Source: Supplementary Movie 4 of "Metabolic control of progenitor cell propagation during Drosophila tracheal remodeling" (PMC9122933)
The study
The authors examine adult progenitor cells of the Drosophila airway (trachea) around the larva-to-pupa transition. Clusters of these cells sit in two body segments of the larval trachea, Tr4 and Tr5, and are known to become active at metamorphosis, when the trachea is rebuilt. The authors image them in living animals and change the activity of candidate signalling pathways.

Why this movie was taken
It tests the FGF pathway. The animal, labelled "btl DN", expresses a dominant-negative form of Breathless (Btl), the FGF receptor, to reduce FGF signalling. Red is most likely RFP-moesin (P[B123]-RFP-moe), the paper's marker for tracheal progenitors; the full genotype for this movie is not given. Related movies are confocal time-lapses of white pupae (start of pupariation), taken through the intact cuticle. Single panel, no control in this file. The printed clock runs from 00:00 to 05:00, read as hours:minutes (31 frames, so about 10 min apart). Scale bar 300 µm.

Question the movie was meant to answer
When FGF receptor function is reduced, what do the labelled progenitor clusters do over five hours, in position, shape and brightness?

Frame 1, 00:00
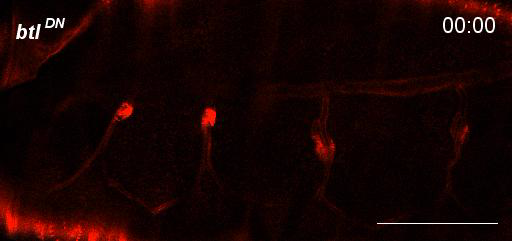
The larval trachea of this pupa is about to be rebuilt, and its progenitors sit in discrete pockets that look undersized. The airway is a tubular epithelium: a dorsal trunk runs the length of the body, and in each segment finer branches, including the transverse connective, descend from it. From other work, progenitors in Tr4 and Tr5 leave their niche at metamorphosis and move posteriorly along the trunk towards degenerating branches that release Branchless (FGF) [PMC12148326], which they sense through Breathless. Dominant-negative receptor should blunt that signal, so the test is whether the cells still advance.

RFP-moesin, the probable label, binds cortical actin and outlines cells. It shows four segmentally repeated swellings. Two are compact, bright caps at the dorsal ends of their connectives. By comparison with the paper's control movie, they are probably Tr4 and Tr5, with the row running posteriorly to two dimmer clusters on the next segments. Each cap covers about 1,200–1,400 µm², against roughly 5,000 µm² in that control. Since FGF also drives proliferation of these cells in the larva [PMC7050688], the pockets probably hold fewer cells from the start, although depth and display gain add uncertainty. The trunk beside the caps is barely detectable, probably out of focus. Arrest cannot be judged from one frame.

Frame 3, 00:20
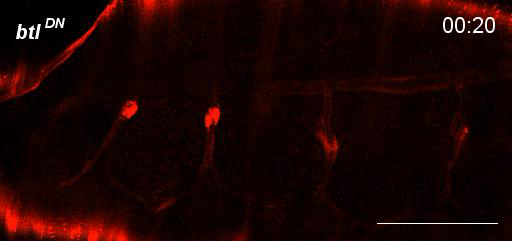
The progenitors stay in their pockets over these first 20 minutes, while the anterior body wall retracts beside them. The labelled wall edge near the first cap moves inward by roughly 20–30 µm and sharpens, more than any airway part moves. That fits the contraction along the body axis by which a larva becomes a short puparium [PMC5226733], although a small change in focus could add to it. The two bright caps drift about 9–13 µm toward the rest of the row, more in the second ten minutes. Their stalks and the third cluster move with them while the fourth hardly moves, so the tissue probably carries the cells rather than the cells crawling along the airway.

The second cap becomes more tapered and tilted and the third cluster looks slimmer, but tilting of the branches could explain both. Neither bright cap sends a visible tongue of cells onto the trunk. This is too early to mean much: in the paper's control movie the cells are also only beginning to spread at this time.

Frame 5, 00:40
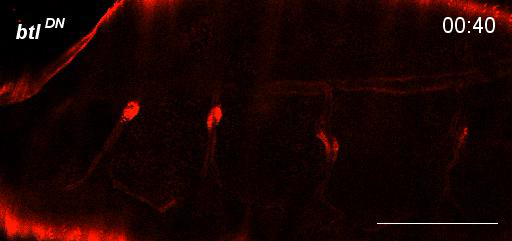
The progenitors remain in their niches, and the larval airway around them is still moving as a suspended network. The two bright caps shift only about 3–6 µm, continuing their earlier direction, while the lower branches between them move about 10–15 µm the same way. The tissue is therefore probably being pulled or tilted by the body rather than cells travelling along the trunk, where no labelled tongue appears.

The second cap changes most: its outline becomes longer and more two-lobed, with a short tail along its own stalk. This could be a slight rearrangement of cells within the pocket, but rotation of the cap would look the same. The third cluster stays put. The fourth dims along with its connecting branch, so loss of focus is likelier than loss of cells. Near the first cap, the body-wall edge separates into two lines, perhaps as a layer folds or pulls away. Forty minutes without exit fits weak FGF reception but does not yet show a block.

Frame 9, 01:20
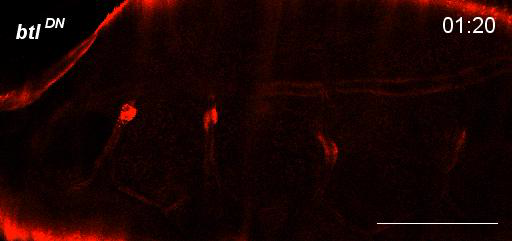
The progenitors are still in their niches at 80 minutes, and the movement here again belongs to the body and airway. Both bright caps nearly hold still until about 01:00, then shift 13–15 µm, away from the rest of the row and toward the lower body wall. Much of the downward step comes between 01:00 and 01:10, when the trunk and the third cluster drop too, while the body-wall edge barely changes. The lower branch near the first cap moves the opposite way along the row, and that cap's stalk steepens. A shared step that reverses the earlier drift suggests internal tissue being pulled or tilted, not directed crawling.

The first cap looks rounder, and the second splits more clearly into two lobes around a dark slit, perhaps cells flanking the airway lumen, or the pocket seen at a new angle. A faint thread above the second cap was already present and is probably its branch to the trunk. The third and fourth clusters look slimmer and their branches fainter, which a focus shift could explain. The visible trunk carries no bright cells, whereas in the paper's control movie a broad tongue already lies along it at this time. Retention therefore now departs from normal timing, as blunted FGF sensing predicts.

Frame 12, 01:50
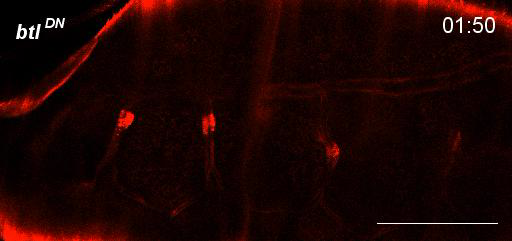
The progenitors remain on their own branches at 110 minutes, and no front of exiting cells is visible on the trunk. In the paper's control movie, the stream from the posterior pocket has by now covered most of the distance to the next branch. Here both bright caps instead sink about 15 µm toward the lower body wall, gradually over the half hour, with a slight drift away from the rest of the row. The lower branch between them sinks too, and the nearby body-wall edge presses further inward, so continued reshaping of the body probably carries the cells. The visible trunk shifts only a few micrometres.

The second cap now shows two parallel lobes continuous with two lines down its stalk, which strengthens the reading of cells flanking an airway lumen. The third cluster changes from a slim crescent to a compact bulge on one side of its branch, mostly by 01:30, as its upper arm dims; the branch may have rotated or left focus, although cells gathering there is possible. It gets no closer to the trunk. The fourth keeps fading, probably by leaving focus. The contrast with the control makes retention a real departure from normal timing, as weakened Breathless signalling would predict.

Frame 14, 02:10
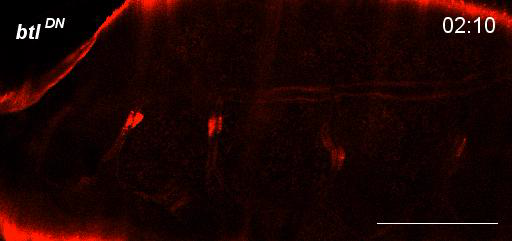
The progenitors are still in their pockets at 130 minutes, while the body and airway move them further. All four clusters shift toward the far end of the row, the first cap about 20 µm, the second about 15 µm, and the third and fourth somewhat less. The caps travel mostly in the first ten minutes and the other two mostly in the second. This graded shift, with stalks following, suggests axial shortening or tilting of the internal tissues. The body-wall edge near the first cap moves slightly outward instead, so it is not simply pushing them. The trunk also straightens as its far end sinks.

The first cap now opens into lobes around a dark slit, as the second did, consistent with cells flanking a lumen. The third cluster is again slim and striped, so its earlier bulge was more likely branch rotation than gathering cells. The fourth sharpens, supporting focus loss rather than cell loss. More trunk is visible near the second cap, yet it carries no bright cells, as expected if Breathless signalling is blunted.

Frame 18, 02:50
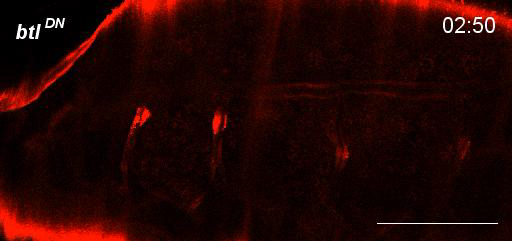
The progenitors still cap their branches at 170 minutes, while the airway beneath them swings. Both bright caps move toward the far end of the row and slightly toward the trunk, the first about 15–20 µm and the second about 10 µm. The lower stalk of the first cap sweeps roughly 40 µm the same way, fastest between 02:30 and 02:40, and the lower branch travels a similar distance. Movement greatest away from the caps means the connective is pivoting, probably as the body wall or internal organs pull its lower attachments, rather than cells crawling.

The first cap tapers into its stalk, and the bright speckled zone below it lengthens to perhaps 20–30 µm. A few cells may be spreading down the stalk, away from the trunk, but the stalk turning into the focal plane could look the same. The second cap keeps its two lobes, the outer one thin. The visible trunk gains no bright cells, so retention continues, consistent with reduced Breathless signalling, though the trunk beside the caps stays poorly resolved.

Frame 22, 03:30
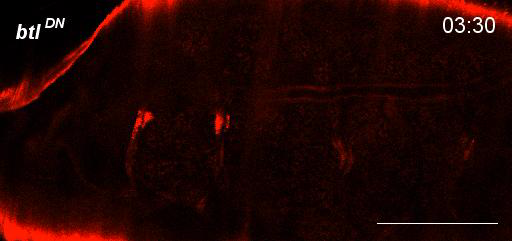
The progenitors remain parked in their niches at 210 minutes, while the connectives below them keep moving. Both bright caps shift only about 3–8 µm, but the lower parts of their stalks swing roughly 15 µm toward the far end of the row, and the first stalk bows. This continues the earlier pivoting, more slowly. Caps, trunk and third cluster also sink together by several micrometres in the last ten minutes, so the network is still being pulled or tilted as a whole.

The speckled tail below the first cap barely lengthens, which weakens my earlier suggestion that cells were spreading down the stalk. The third cluster loses its one-sided bulge and becomes a dimmer, two-lined crescent, again best explained by branch rotation. Beyond the first cap, a thin curved branch over 100 µm long emerges, partly visible by 03:00; probably an existing airway entering focus, since growth that fast is unlikely. More distal trunk is visible, but without a bright cell front. In the paper's control movie the stream has by this time passed the next branch. Retention here fits impaired Breathless signalling, though undersized pockets or poor health could contribute.

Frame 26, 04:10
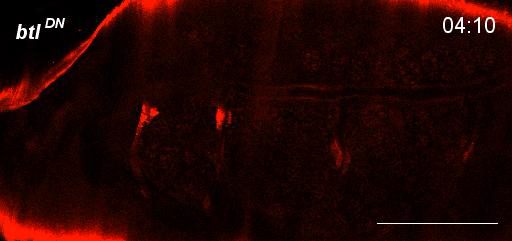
The progenitors remain at the tops of their branches at 250 minutes, while the airway below them is tugged back and forth. Both bright caps rise about 13–14 µm toward the trunk's level, mostly by 03:40, then jog sideways. A small pull, about 15 µm at the lower branch, shows at 03:40. Around 04:00 the lower end of the first stalk swings tens of micrometres away from the row and returns by 04:10; the lower branch swings about 30 µm and returns with it, while the first cap moves 10–15 µm and the second less. Such reversible movement is probably driven by body-wall muscle or gut contractions, not crawling. It differs from the earlier pivot, which built up over many frames and stayed.

The first cap's lobe facing the second cap becomes more pointed, perhaps through slight cell spreading, though tilting could do the same. The thin curved branch fades after 03:40, supporting passage through focus. Rounded, grainy cells now stand out beside the trunk, probably fat body coming into view, and the trunk and a branch above the third cluster look dark against them. No bright cells line either. The control's trunk is by now sheathed in progenitors, so continued retention fits blunted Breathless signalling.

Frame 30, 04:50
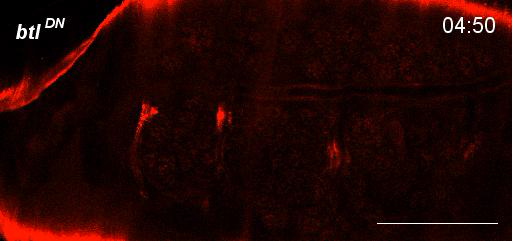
The progenitors still hold their niches at 290 minutes, while the airway beneath them rocks back and forth. The lower end of the first stalk swings about 70 µm away from the row at 04:20, returns by 04:30, swings about 50 µm at 04:40 and returns again. The lower branch moves with it by roughly 30 µm, but the first cap shifts at most about 15 µm and the second about 5 µm. With the swing at 04:00, this makes three large, reversible pulls on a connective held near its top. The body outline stays still, so internal muscle or gut contractions are likelier than whole-body shortening. Ten-minute sampling cannot give the true rhythm.

The third cluster drifts about 10 µm toward the caps, brightens and becomes more compact and upright, so branch rotation remains likelier than cells gathering. The fourth turns into a longer, slanted streak, as a tilting branch would. No bright cells line the visible trunk, nor does any signal like the control's stream appear beside the caps. Nearly five hours of retention fits blunted Breathless signalling, though one animal cannot exclude poor health.

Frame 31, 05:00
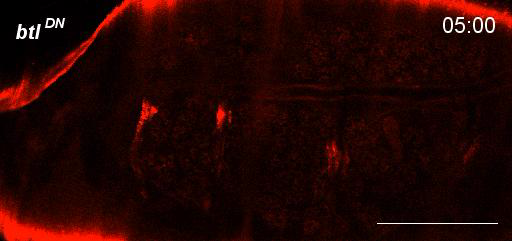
The progenitors end the recording where they began, capping their own branches. In the last ten minutes both bright caps move by no more than a few micrometres, and the lower end of the first stalk stays near its 04:50 position, so no further pull shows here. The third cluster separates again into thin stripes beside its dark branch, as expected from a branch rotating through focus, while the fourth stays a slanted streak. The first cap fills into a solid wedge, but it sends no tongue onto the trunk.

Over five hours, the clusters were carried by moving tissue and changed outline, with no labelled front along the visible trunk. The first cap gained about a third in projected signal as it stretched down its stalk, while the second lost about a third and the dimmer clusters faded more. Opposite changes in neighbouring caps suggest tilt and focus rather than growth or loss of cells. In the paper's control movie, the stream has by now run well past the next branch. The contrast fits progenitors that cannot read Branchless properly through Breathless. Delayed exit, a shortage of cells in small pockets, poor health, or a few cells missed on the poorly resolved trunk beside the caps remain possible.

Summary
The larval airway holds nests of progenitors on segmental branches. From other work, Tr4 and Tr5 progenitors leave these nests at metamorphosis and move posteriorly along the trunk [PMC12148326], guided by Branchless (FGF) through Breathless. Here dominant-negative Breathless should blunt that sensing. At 00:00, RFP-moesin, the probable label, shows two bright caps, probably Tr4 and Tr5, and two dimmer clusters behind them. All four remain on their branches through 05:00, with no labelled front on the visible trunk.

The surrounding tissue moved more. The anterior body wall drew in until 01:50, then eased back slightly. From about 02:10 the connective below the first cap pivoted strongly, and between 04:00 and 04:50 its lower end swung away and back three times. By 05:00 the first cap had shifted about 55 µm along the row and the second about 30 µm, probably carried by this tissue. From 01:20 the second cap, and at 02:10 the first, showed lobes around a dark slit, probably cells flanking an airway lumen. The first ended as a pointed wedge.

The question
With FGF receptor function reduced, the labelled clusters stay on their branches for five hours. The distance from the second cap to the third cluster stays near 280 µm, so the second cap does not advance relative to the airway behind it. The first cap gains about a third in projected signal and the second loses about a third; the dimmer clusters fade. Tilt and focus can explain these changes. Frames 00:00, 02:10 and 05:00 show the retention best.

The control in the paper's companion movie, on the same clock and scale, has a tongue on the trunk by about 01:00, and its stream passes the next branch by 03:20. A stream like that would be seen here even beside the caps, but a few escaping cells on that poorly resolved trunk could be missed. The contrast supports a need for FGF reception. One animal cannot separate lost guidance from too few cells, delay or poor health.

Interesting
First, the bright caps start small, about a quarter of the control's projected area. FGF signalling also drives proliferation of these progenitors in the larva [PMC7050688], so the receptor block probably acted before the movie began. In the companion sd knockdown, pockets over twice as large also stay put, so small size is not required for retention. Confidence is moderate because depth and display gain differ. Counting nuclei, then blocking the receptor only at pupariation, would separate growth from guidance.

Second, the lower connective swings reversibly at 04:00, 04:20 and 04:40 while the caps move little. Muscle or gut contractions may pull on an airway anchored near its top. The swings are clear, their source is not. Imaging every few seconds with muscle and gut markers, then silencing muscle, would test this.

Third, the gap between the bright caps narrows from roughly 210 to 180 µm, and by 04:10 the first cap points toward the second. This could be local tissue shortening or a weak residual advance. I favour shortening, with moderate confidence, because much of the shift comes in shared steps and the stalk moves too; tracking labelled nuclei against trunk landmarks would separate them.

